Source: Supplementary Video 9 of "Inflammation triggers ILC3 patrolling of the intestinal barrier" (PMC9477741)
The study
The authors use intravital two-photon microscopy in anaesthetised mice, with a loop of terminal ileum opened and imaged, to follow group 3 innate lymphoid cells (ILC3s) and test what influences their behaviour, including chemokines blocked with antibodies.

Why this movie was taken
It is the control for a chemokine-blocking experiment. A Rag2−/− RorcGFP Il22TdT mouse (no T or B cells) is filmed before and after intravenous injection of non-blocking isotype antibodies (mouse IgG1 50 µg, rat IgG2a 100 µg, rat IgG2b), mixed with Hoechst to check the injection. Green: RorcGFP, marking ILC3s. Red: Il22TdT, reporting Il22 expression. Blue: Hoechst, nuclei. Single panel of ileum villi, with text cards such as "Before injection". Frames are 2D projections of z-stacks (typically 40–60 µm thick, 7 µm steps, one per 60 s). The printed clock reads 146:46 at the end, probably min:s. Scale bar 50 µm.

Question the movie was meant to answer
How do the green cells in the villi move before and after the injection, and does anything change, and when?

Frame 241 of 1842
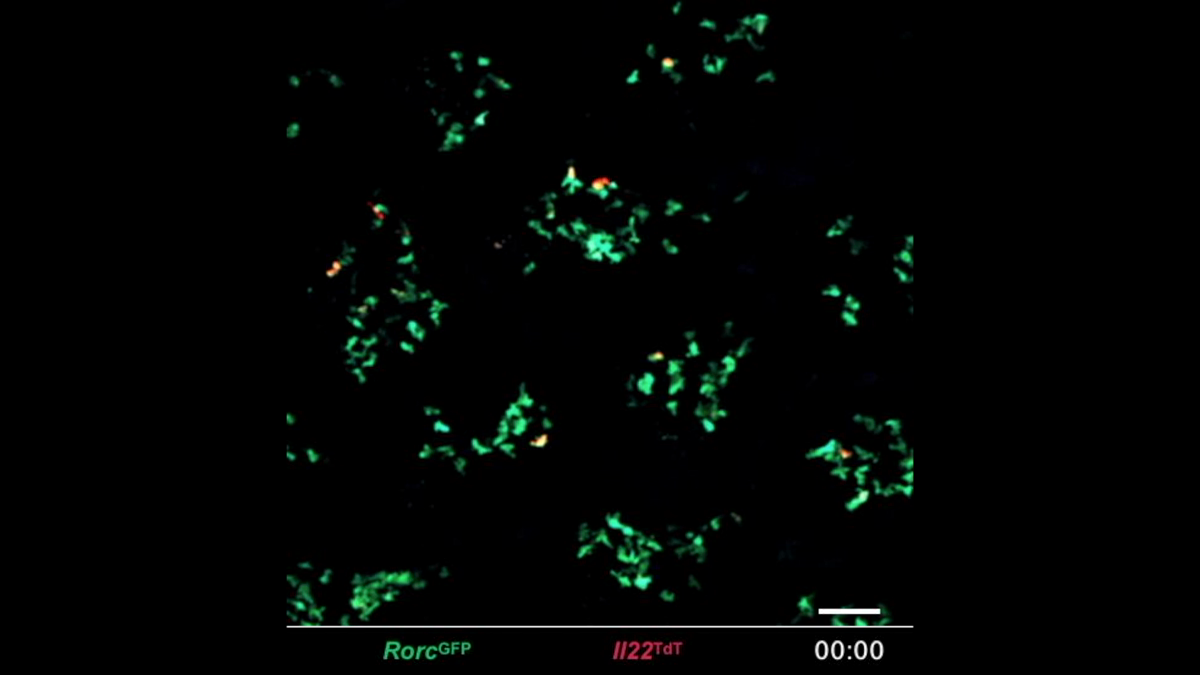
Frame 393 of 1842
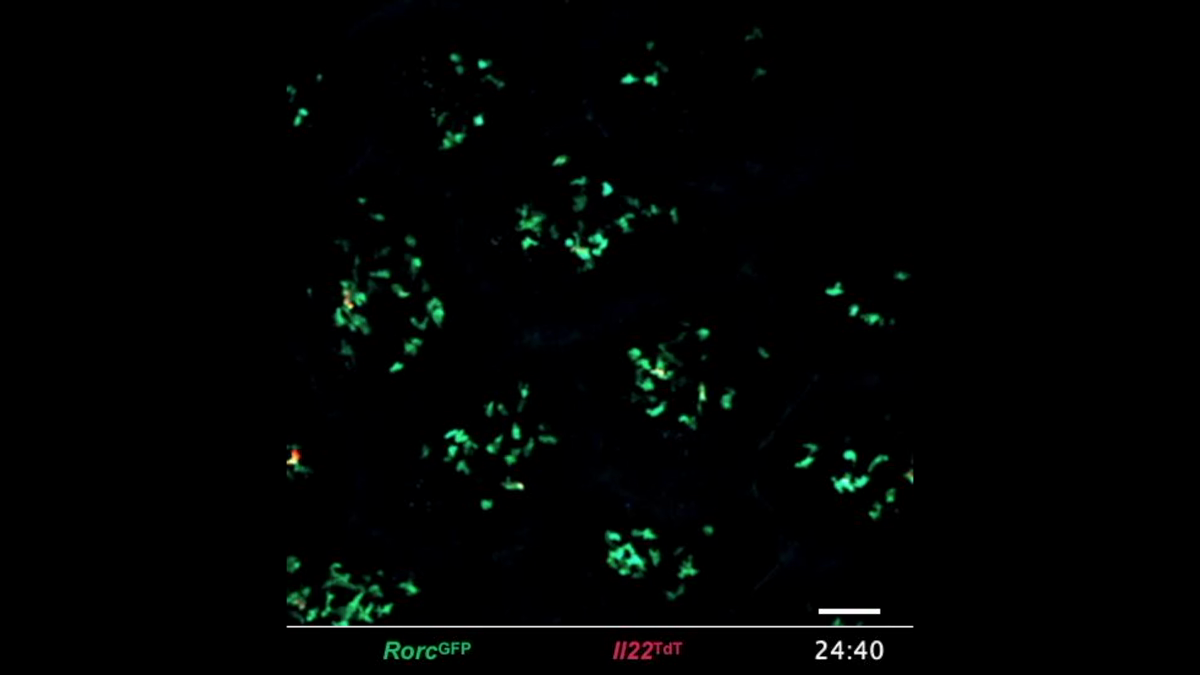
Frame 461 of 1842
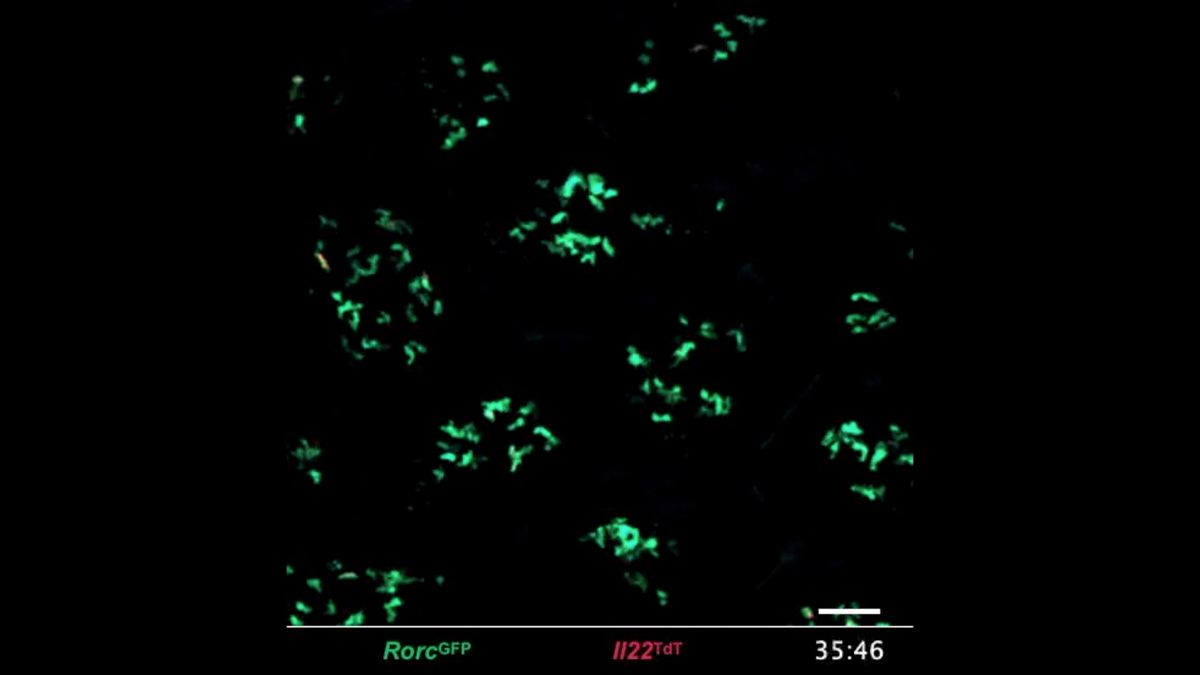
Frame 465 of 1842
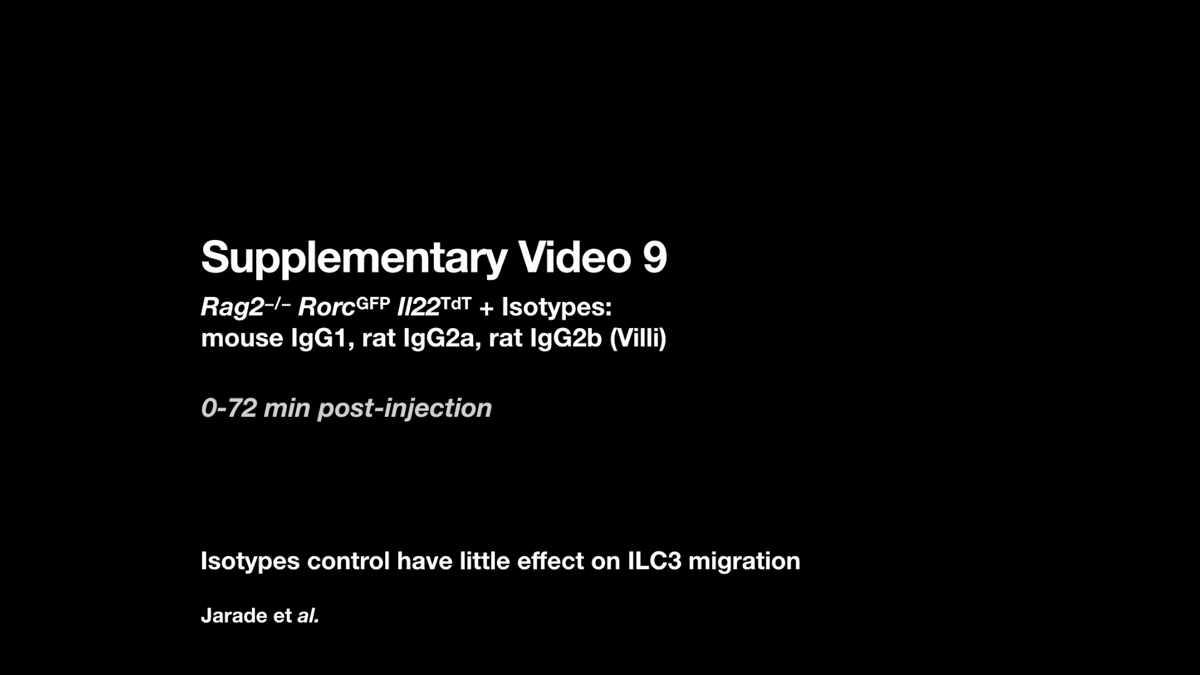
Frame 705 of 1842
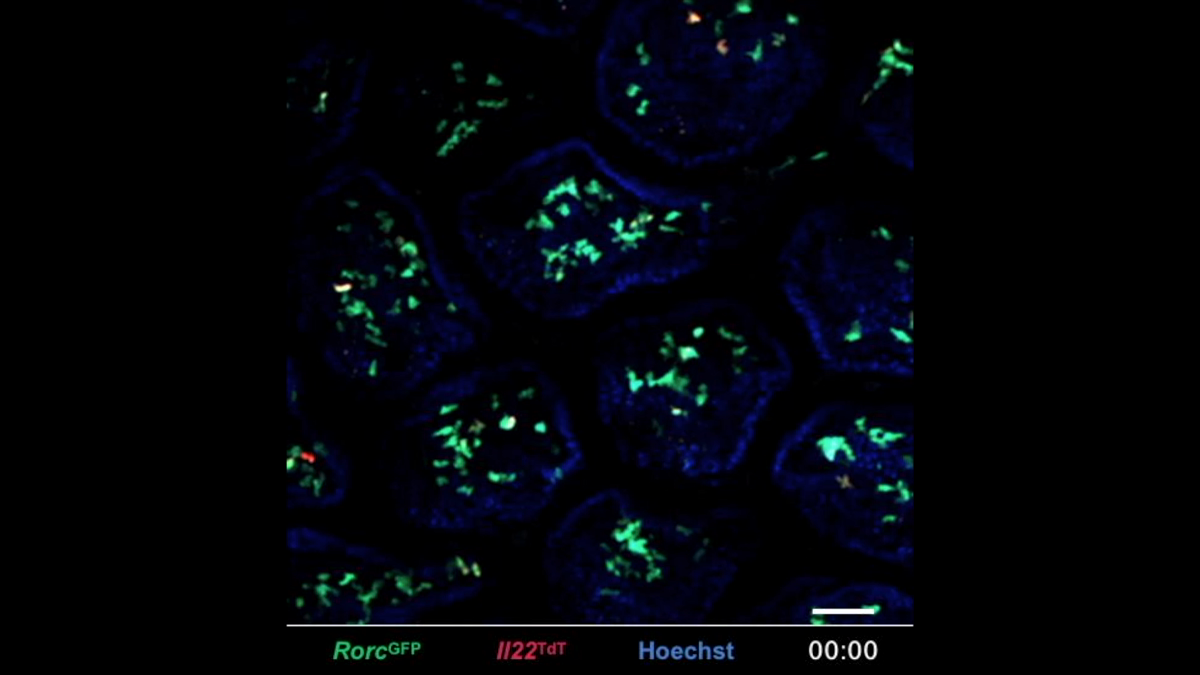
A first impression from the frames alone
One villus combines three oddities: ILC3s fixed at baseline, mobile after the injection, then bright Hoechst-labelled nuclei as its GFP cells disappear. Seen: ILC3s in this villus keep nearly the same pattern for about 36 min while ILC3s in other villi reshuffle. They move within 4 min of the post-injection recording. From about 12 min a tight cluster of very bright Hoechst dots appears in this villus, unlike the diffuse small nuclei in its neighbours. It persists while visible GFP cells fall to about three by 72 min. Known: interrupted blood flow can stall crawling leukocytes, and reperfusion can injure tissue; dying cells have condensed nuclei that stain brightly with Hoechst. Inference: the villus may have been underperfused, then reperfused, with local cell damage or loss. A shift of focal depth could instead change which nuclei and ILC3s are seen, but would not readily explain the earlier fixity.

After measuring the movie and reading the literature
One villus's immune cells freeze, then restart
In one of the gut villi filmed in a living mouse, immune cells stayed almost frozen for about 36 minutes while cells in neighbouring villi crawled, then moved again around the time of an injection whose blood-borne dye reached that villus last; poor local blood supply is a possible but untested cause.

In a T- and B-cell-deficient mouse, ILC3s crawl through the villi. In 1 of 11 villus regions in this movie they hardly moved for the 36-minute baseline. After 12 minutes the cell pattern there still correlated at 0.84; the other ten lay between 0.21 and 0.34. About 95% of linked steps were below 2 um/min, against 38-75% elsewhere. A scan of 54 windows put this villus in all five top places. Neighbours move in the same frames, so this is not a frozen recording.

The cells then restarted. The first frame after injection still resembles the old layout; cells stretch within one to four minutes, and persistence joins the range of other villi. But they remained rather slow, some loosening began before injection, and one round cell never moved.

A clue the first reader did not note is the dye. Hoechst travels in blood, and in this villus, 1 of 9 measured, it arrived last and least: 8% of plateau in the first frame against 30-55%, and 29.6 minutes to reach 80% against 4.9-16.0. Matching pixels for brightness shrinks the gap and a few dim bands elsewhere are as slow.

Poor perfusion is my leading explanation, at about 0.45, and it is not shown. Flow or oxygen during the arrest cannot be measured here. The dye was seen only once the cells were moving. The tests that could be run went against a general rule: across the nine villi baseline persistence did not track dye arrival (rho -0.13 to -0.37, not significant), nor among the eight others, nor in Videos 10, 11 and 13. The pairing appears in 0 of 5 other movies, of which only Video 10 still shows dye filling. Mechanical restraint or ordinary local differences remain possible, and a deep villus could give dim dye.

The injury part is weak. The bright nuclei match the brightest in other villi (164 against 172 and 175). Visible green area does fall, from 624 to 194 pixels by 72 minutes, but the fall starts in baseline and death, migration and depth cannot be separated; a gross depth shift is unlikely early, since the outline kept its size.

The paper shows this villus at 40 minutes in Extended Data Fig. 5a without comment. Its isotype plots pool cells. The nearest opened paper shows oxygen-dependent, reversible T-cell slowing in tumours (PMC6423744). What is left as new is one gut villus whose ILC3s arrest and restart, with late dye, cause untested.

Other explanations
1) Local mechanical restraint or damage at this villus from the mount, no flow loss: about 0.2; explains fixity; late dye only if flow is also restricted.
2) Ordinary villus-to-villus difference in local signal (chemokine, contact): about 0.2; fits the null dye correlation; does not predict the late dye.
3) Depth: about 0.1 as cause of fixity (depth cannot freeze cells), about 0.5 as part of the GFP fall and of the dim dye. Against a gross shift in the first 72 min: outline scale 1.00 (step 0.04), anchored cell still bright, small specks recur. For: the villus is dim throughout and another region loses GFP late; a deep villus also gives weak dye.
4) Display offset making a dim villus look late: about 0.3 for the size of the delay; intensity matching shrinks it but leaves the main bands slow.
5) Frozen, duplicated or misregistered frames: below 0.02; neighbours move in the same frames.
6) Isotypes or Hoechst activating ILC3s: about 0.05; other villi did not change alike and loosening began before injection.
7) Bright nuclei as dead cells: about 0.15; rival is normal nuclei near the vessel supplying dye, or another depth; not separable here.

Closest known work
Nearest, opened: PMC6423744. T cells in leukaemic bone marrow and lung tumours are very slow below 5 mmHg O2 and regain speed when 100% O2 is breathed. Same: reversible in vivo slowing of lymphoid cells. Differs: oxygen measured, T cells, tumours. Left as new: one gut villus whose ILC3s arrest and restart with late dye; cause unmeasured.
Source PMC9477741, opened by keyword passages: ILC3 arrest by T cells or chemokine blockade, pooled per cell, not per villus.
Not opened, abstracts or openings only: PMC5494430 (uneven villus blood flow in septic pigs); PMC2033749, PMC1977212 (Hoechst for regional or transient tumour perfusion); PMC1971547 (Hoechst itself briefly lowers tumour blood flow, a caution for using dye arrival).

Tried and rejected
Graded link between arrest and dye: null across 9 villi and without the focal villus; null in SV10, SV11, SV13 baselines and for post-injection windows in SV9 (-0.08), SV11 (-0.21), SV13 (0.06). SV10 crashed in a check and was rerun in a check. SV8 dye too faint to test. Blue-dot counts did not single out the focal villus (0-10; others up to about 50). Unusual nuclear brightness: rejected. Gross depth change in the first 72 min: not seen. Searches for leukocyte arrest on flow loss in villi: no match in seven queries.

